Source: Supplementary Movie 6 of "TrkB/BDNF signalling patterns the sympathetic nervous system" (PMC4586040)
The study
The authors film neural crest-derived sympathetic ganglion cells in living slices of chick embryo trunk. Primary sympathetic ganglia (PSG) first form near the dorsal aorta and later shift dorsally to a permanent site. The authors test what part preganglionic axons, which leave the spinal cord through the ventral root (VR), play in this.

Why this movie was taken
It is a surgical test. The ventral root was cut at the base of the ventral neural tube after dorsal migration had begun (HH stage 25 in the text, 27 in the figure legend). The movie opens with a schematic labelled "Transection of VR", showing preganglionic neurons (PGN, green), VR, splanchnic nerve (SN), dorsal root ganglion (DRG) and PSG cells (red); its arrows and question marks are drawn, not data. The live images are greyscale confocal fluorescence, probably the EGFP electroporated into premigratory neural crest. The general method is one image every 5 min for about 12–16 h; no clock or scale bar is visible in the frames supplied.

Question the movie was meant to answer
How do the ganglion cells, their protrusions and their position behave after the ventral root is cut?

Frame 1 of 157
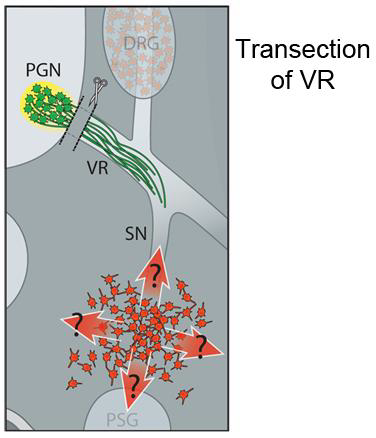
In the chick trunk, neural crest cells migrate ventrally and gather beside the dorsal aorta as primary sympathetic ganglia, then move back dorsally to build the permanent chain. Meanwhile preganglionic neurons, whose cell bodies lie in the spinal cord, send axons out through the ventral root and toward the splanchnic nerve to reach those ganglion cells, their future synaptic targets. The axons could therefore serve as a track, a source of attractant or a means of holding the cells together, and cutting them tests whether the cells need that contact or signal once migration is under way.

This opening frame is a drawing, so it gives the design and no cell behaviour yet. The cut falls where the root leaves the neural tube, parting the axons from their cell bodies but leaving distal lengths that end near the top of the splanchnic nerve. Such stumps may stay intact for some hours before degenerating, so any loss of influence could be delayed. The cut would probably also sever somatic motor axons in the same root. The ganglion cells are drawn as a loose, process-bearing cluster already dorsal to the faded primary site, with their next direction left open: dorsal, ventral or sideways.

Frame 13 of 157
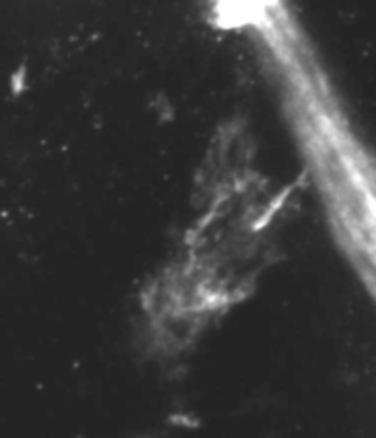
The sympathetic ganglion cells still form one loose, connected population at the start of the live record, spread along the dorsoventral axis between the nerve and the midline. Their fine processes overlap in a mesh, densest toward the ventral end, with a fainter dorsal extension that fits the cut having been made after dorsal migration began. One slender process or elongated cell spans from the nerve toward the group, roughly where the splanchnic branch should lie; it could be a ganglion cell process or a Schwann cell precursor.

The intense mass above is probably the DRG. The thick bundle beside the ganglion matches the structure that the paper's companion movies label as ventral root, so here it is probably the distal root and spinal nerve beyond the cut. Sensory axons and Schwann lineage cells of crest origin could light it, and a companion movie also shows labelled axons growing from the root into the ganglion, so cut motor or preganglionic axons may be labelled too. The cut site itself is not recognisable, and an intact look would be expected before severed axons degenerate. With only the drawing before it, this frame is a baseline, not a response.

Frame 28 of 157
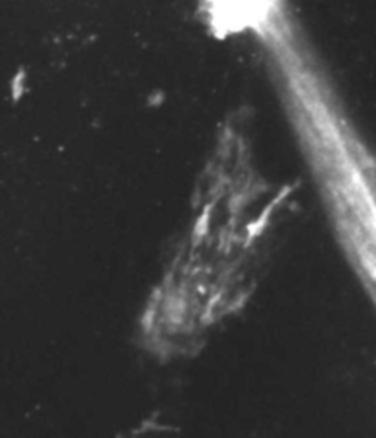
The sympathetic ganglion cells remain motile and connected but do not move as a group: over roughly 75 min, if each frame is one 5-min image, the ventral end of the population stays put while the dorsal tip advances only slightly. Within it, the mesh resolves into more parallel, dorsoventrally elongated cells and processes, and a fine lateral process reaching toward the nerve withdraws, so the group narrows. This could be cells aligning along a shared track or losing lateral attachments; a focus shift could add to the sharper look.

The slender structure by the nerve now looks like one or two elongated cells rather than just a process. Swellings, probably cell bodies, shift along it, and the largest ends nearer the ganglion while its tip parts slightly from the nerve. That suggests soma translocation toward the ganglion, though two overlapping cells or a division are possible. Continued remodelling argues against general damage to the slice, but without an uncut control none of this can be assigned to axon loss.

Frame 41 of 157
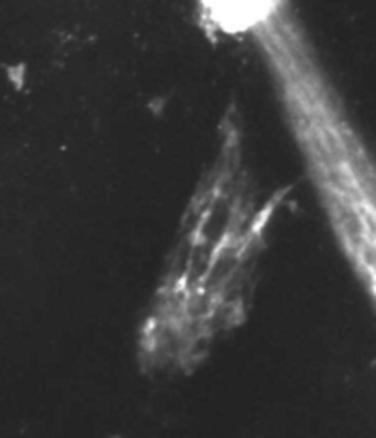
The sympathetic ganglion cells stretch into long strands and begin to shift their weight ventrally, away from the target. Over roughly 65 min, on the same timing assumption, the dorsal part thins to a narrow tip that gains a little ground, its flank nearest the nerve pulls in, and the centre of the labelled population moves ventrally by about an eighth of its length. From about halfway, a midline-side soma slides ventrally along its strand and a compact bright body near the ventral end moves the same way, so cell bodies are leaving the dorsal strands while their processes stay extended. Gaps open between the strands, which stay linked by processes, so cells are probably elongating and aligning while keeping contact.

The elongated cell by the nerve corrects my suggestion of steady translocation toward the ganglion: its soma moves back toward the nerve for about half an hour, then returns to where it began, while a thin process extends from its opposite end into the mesh. It nearly bridges nerve and ganglion, without settling there.

One small bright body among the moving cells stays almost fixed, which argues against simple slice drift. The compact bodies could be rounded somata, process swellings or dying-cell fragments, so neither cell loss nor a response to the cut is established.

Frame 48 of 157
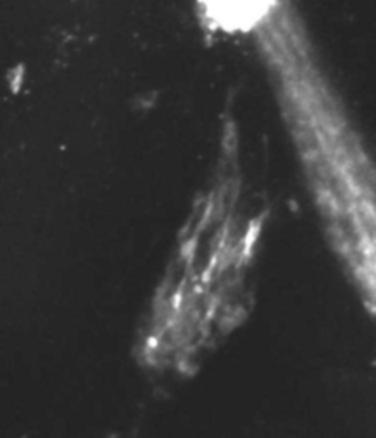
The ventral shift of sympathetic ganglion cell bodies now spreads through the group. Over roughly 35 min, on the same timing assumption, at least three elongated somata slide toward the ventral end, the central one leaving a thin process stretched dorsally behind it, and the bulk of the population follows, with its dorsal shoulder receding and its ventral margin advancing. The small bright body beside their path hardly moves, so slice drift or uniform stretching explains this poorly. Soma translocation is more likely, with actomyosin probably moving each cell body along an already extended process.

The cell that nearly bridged nerve and ganglion gives up its reach toward the nerve: its tip withdraws and its soma shortens and moves to the ganglion's edge. A fine process appears dorsal to it, probably its own, so it is still exploring.

Faint processes or cells also appear beyond the ventral margin, while the dorsal tip thins to a filament without cell bodies following. This fits lost dorsal guidance, but cells in this system also move back and forth when the root is intact, so the movement of single cells cannot by itself be assigned to the cut.

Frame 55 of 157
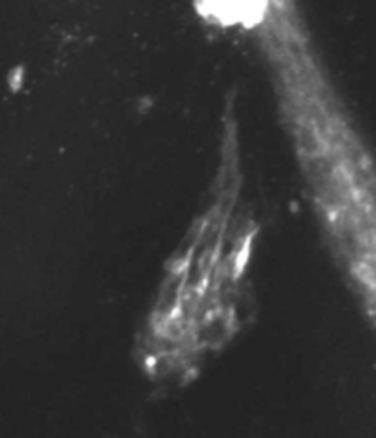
The ventral shift of sympathetic ganglion cell bodies continues, while their dorsal connections stay extended. Over roughly 35 min, on the same timing assumption, the somata on the midline side and in the centre slide farther ventrally, drawing their strands into long, thin processes. A compact bright body at the ventral end moves the same way. The dorsal tip neither advances nor retracts, but its neck loses its swelling and becomes two fine strands, so it is probably held by adhesion while cell content moves out of it.

The cell that left the nerve also shifts ventrally, its tapered process still pointing back; the fine filament dorsal to it fades. Isolated cells outside the ganglion hardly move, arguing against slice drift. A rounded gap opens among the ventral cells nearest the nerve, probably through mesh rearrangement or around an unlabelled cell.

The nerve changes from streaked to granular, with a new bright spot. Axon or glial damage is possible, but so is a focus shift, so this is not evidence of degeneration.

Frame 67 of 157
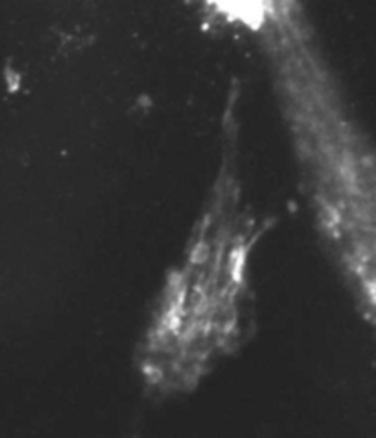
The ganglion cells' ventral shift slows to a near standstill. Over roughly 60 min, on the same timing assumption, the population still moves ventrally in the first half, then almost stops; the bright midline-side soma barely advances and the dorsal tip gains a little ground. The earlier shift may therefore have been one bout of soma translocation lasting about two hours rather than steady retreat.

The cell that left the nerve now separates the movement of its body from that of its process. Its soma edges ventrally, but its process extends back toward the nerve after wavering, ending in a small swelling, possibly a growth cone. It can still explore after surgery, but its target is unknown.

The ventral mesh also rearranges, and the rounded gap on its nerve side breaks up, so that gap was not a lasting boundary. A ring-outlined body emerges among the midline-side strands; it could be a soma rounding before division or one entering focus, but no division is visible.

The nerve's bright spot disappears and faint streaks remain proximally, but the bundle has lost more than half its starting signal while the ganglion and an isolated cell beside the nerve keep theirs. General bleaching therefore explains this poorly; fragmentation of severed, labelled axons or a change in the optical plane through the nerve would both fit.

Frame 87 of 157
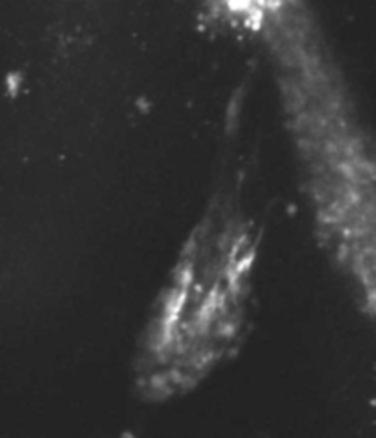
The dorsal lead of the population separates from the rest while the main group of sympathetic ganglion cells stays near its ventral position. Over roughly 100 min, on the same timing assumption, the foremost elongated cell or process sends its tip slightly dorsally, bending toward the DRG and nerve root. The neck behind it fades almost to nothing, leaving its swelling nearly isolated. Probably a few leading processes can still advance, but most cell bodies do not follow. The link may be broken, or too thin or out of focus to see. Fainter filaments later appear nerve-side of the old neck, so protrusion continues.

Midline-side somata change shape and shift slightly both ways, with no further net ventral retreat. Small rounded bodies line the ventral margin, probably rounded somata or process ends. The cell that left the nerve keeps its process pointing back, now finer and longer, while its soma hardly advances, again uncoupling exploration from translocation.

The nerve stays granular but loses no more signal, so whatever changed it was largely over by the start of this interval. The DRG signal dims into spots, which could be cell loss there or its labelled cells leaving the optical plane.

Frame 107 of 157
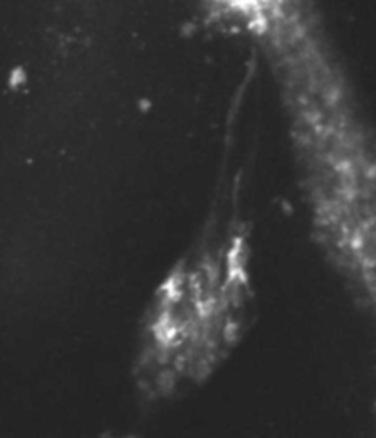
The sympathetic ganglion cells lose their parallel, stretched arrangement and gather into a shorter, blockier cluster, still without dorsal movement of the group. Over roughly 100 min, on the same timing assumption, the cluster's dorsal shoulder recedes ventrally while its ventral margin stays nearly fixed. The midline-side strand gathers ventrally and sends out a side branch, which briefly joins the nerve-side strands in a U before breaking into separate clumps. Cells are probably retracting long processes and testing lateral contacts; in chick sympathetic ganglia, N-cadherin supports such aggregation.

The cell that left the nerve loses its long process toward it early on, then becomes a compact, dorsoventrally aligned body with a forked ventral end.

The dorsal lead thins into one long process reaching close to the DRG and nerve root, its swelling spread out or gone. A faint filament now runs from it to the cluster, so my suggestion that it might have detached looks wrong. A second filament persists nerve-side, so protrusions still reach dorsally while cell bodies stay behind. Dorsal guidance may be weakened rather than absent, but losing traction could look the same.

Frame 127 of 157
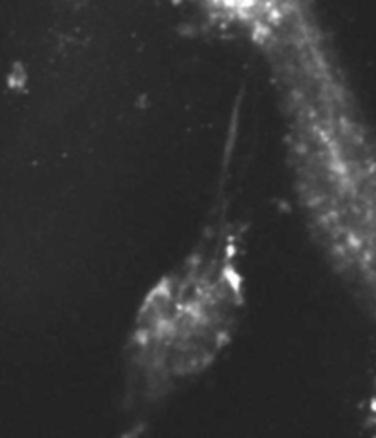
The sympathetic ganglion's dorsal reach shortens, and the leading process still fails to pull cell bodies up. Over roughly 100 min, on the same timing assumption, its tip first thins to a thread near the DRG and nerve root, then pulls back over less than half an hour about midway and holds, still extending well dorsal of the cluster, while its thickened part slides ventrally. The nerve-side filament meets it briefly at the neck and then fades. Lost distal adhesion or pull from the cluster could both explain this.

The cell that left the nerve concentrates its body ventrally into an angular soma, leaving a beaded dorsal remnant. This is probably soma translocation with a breaking trailing process, though fragmentation of a dying cell is possible.

Midline-side cells flatten along the cluster's edge, giving it a smoother, rounder outline that suggests tighter cohesion. From the ventral end a faint extension grows toward an isolated cell farther ventral, so the cluster now reaches back toward the primary site; dim cells entering focus could add to it.

Some streaks return to the nerve for a time, but its signal does not recover and most of it stays granular. Shifting focus may explain the streaks without excluding axon damage.

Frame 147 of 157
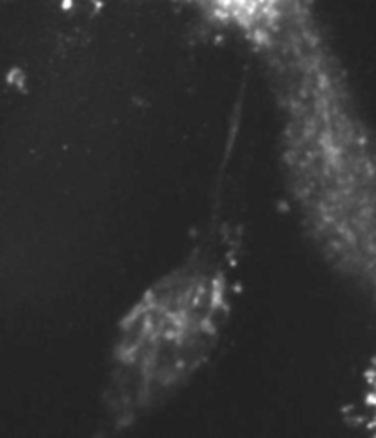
The sympathetic ganglion cells resume a slow drift as one cohesive cluster, ventrally and about equally toward the midline, even though one process still reaches toward the DRG. Over roughly 100 min, on the same timing assumption, the dorsal shoulder, midline-side cells and cluster centre all move away from the nerve while the isolated cell beside it stays put, so whole-slice drift is unlikely. The faint ventral extension strengthens into a tail of dim cells or processes toward the primary site. The leading process lengthens dorsally a little, then slips back to about where it began. Without cell bodies following, it probably explores or anchors without transmitting enough traction.

The cell that left the nerve rounds up, then separates into two bodies about halfway through. The inner one elongates and puts out processes within the cluster; the outer stays round, then shrinks and dims. Division is plausible, since sympathetic neuroblasts can still divide at these stages, but a surviving cell shedding a fragment, or two overlapping cells, would also fit. The inner body's re-spreading argues against death of the entire cell. The beaded remnant dorsal to it persists as a group of small round bodies, which fits a broken process or dying-cell debris.

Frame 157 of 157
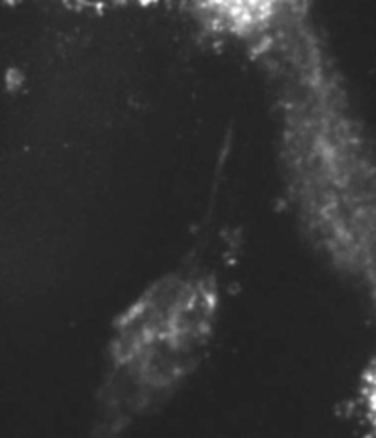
The sympathetic ganglion cells end the record by losing much of their dorsal reach. Over roughly 50 min, on the same timing assumption, the leading process pulls its tip well back from the DRG and its thickened part slides ventrally, mostly in the second half. Lost tip adhesion or inward contraction would fit. The cluster itself shifts slightly ventrally and toward the midline while the isolated cell by the nerve scarcely moves.

Midline-side cells draw in a short spur and flatten along the edge, probably strengthening contact with neighbours. The inner of the two separated bodies withdraws a process, rounds up, then forks dorsally, so it remains active. Its outer partner becomes a dim ring, making a shed or dying fragment likelier than a healthy daughter.

After the cut, then, cells keep extending processes and adhering, but the group never advances dorsally: its dorsal shoulder recedes while its ventral end holds or extends. In an uncut companion slice the opposite happens, with the trailing ventral end moving up toward a dorsal end that holds its place. This fits a need for preganglionic axons, though a matched sham-cut slice is required to exclude injury effects.

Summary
In the chick trunk, sympathetic ganglion cells move dorsally from beside the aorta, while preganglionic axons grow toward them through the ventral root. Times here assume 5 min per frame, counted from frame 13, the first live image.

After the cut, the cells first formed a loose mesh, then stretched into linked dorsoventral strands (to about 2.3 h, frame 41). From about 1.75 h (frame 34) several somata slid ventrally along these strands, carrying the centre of the population ventrally by about a third of its length before it almost stopped at about 4 h (frame 61). The leading process kept extending almost to the DRG and nerve root, while the strands behind it drew into a compact cluster (frame 107, about 8 h). It pulled back at about 8.5–9 h (frames 116–119), held, then retracted further at the end. From about 9.5 h (frame 127) the cluster drifted ventrally and toward the midline and a faint ventral tail lengthened from it (frames 127–157, to 12 h).

Cells thus kept protruding and adhering, but cell bodies did not follow the dorsal reach. Adhesion or actomyosin contraction probably outweighed dorsal traction.

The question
Largely answered for behaviour, only partly for cause. After the cut, the ganglion cells kept extending and retracting processes but did not advance dorsally as a group. The leading tip gained ground from frame 41 through 67 to 107, then lost it by 157, while the dorsal shoulder receded and the cluster ended farther ventrally. In an uncut companion slice the trailing ventral end instead moves dorsally while the dorsal end holds; where the root is removed entirely, the authors' caption says most cells remain confused and some move to the root. This fits preganglionic axons being needed for dorsal migration to continue, and shows that protrusion alone was not enough. It does not prove the need: the cut is shown only in the drawing (frame 1), the axons cannot be told apart in the nerve, and companion slices are not matched sham cuts. Injury, loss of somatic motor axons and slice deformation remain possible contributors.

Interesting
First, dorsal protrusion was uncoupled from soma movement (frames 67–157). A dorsal cue may persist, perhaps from distal axon stumps or the DRG, without enough traction to move cell bodies. In mouse embryos lacking motor nerves, sympathetic neurons project early and abnormally toward the DRG (PMC11329663), so the reach seen here could also be a misdirected process released by axon loss. I am confident of the uncoupling, but not of its cause. Imaging myosin and adhesions in cut and uncut slices, or removing the stumps, would test this.

Second, the cells compacted after the cut (frames 67, 107, 157). A ganglion also condenses beside an intact root in a companion movie, so compaction is not specific to the cut and may not need continuous axon connection to the spinal cord. Confidence is moderate, since the stumps could persist and focus changes. N-cadherin blockade with three-dimensional tracking would test the role of adhesion.

Third, the nerve lost more than half its signal and most of its streaks by about 4.5 h (frame 41 against 67), then stayed dim and largely granular, with streaks returning only briefly (around frame 117). The ganglion and an isolated cell beside the nerve kept their brightness through that loss, so bleaching explains it poorly. Severed labelled axons may be fragmenting, or sensory axons and Schwann cells may be stressed, either of which could itself affect the ganglion. Confidence is low, because a change of optical plane fits too. Axon and Schwann markers, a death reporter and a sham-cut slice would separate these.

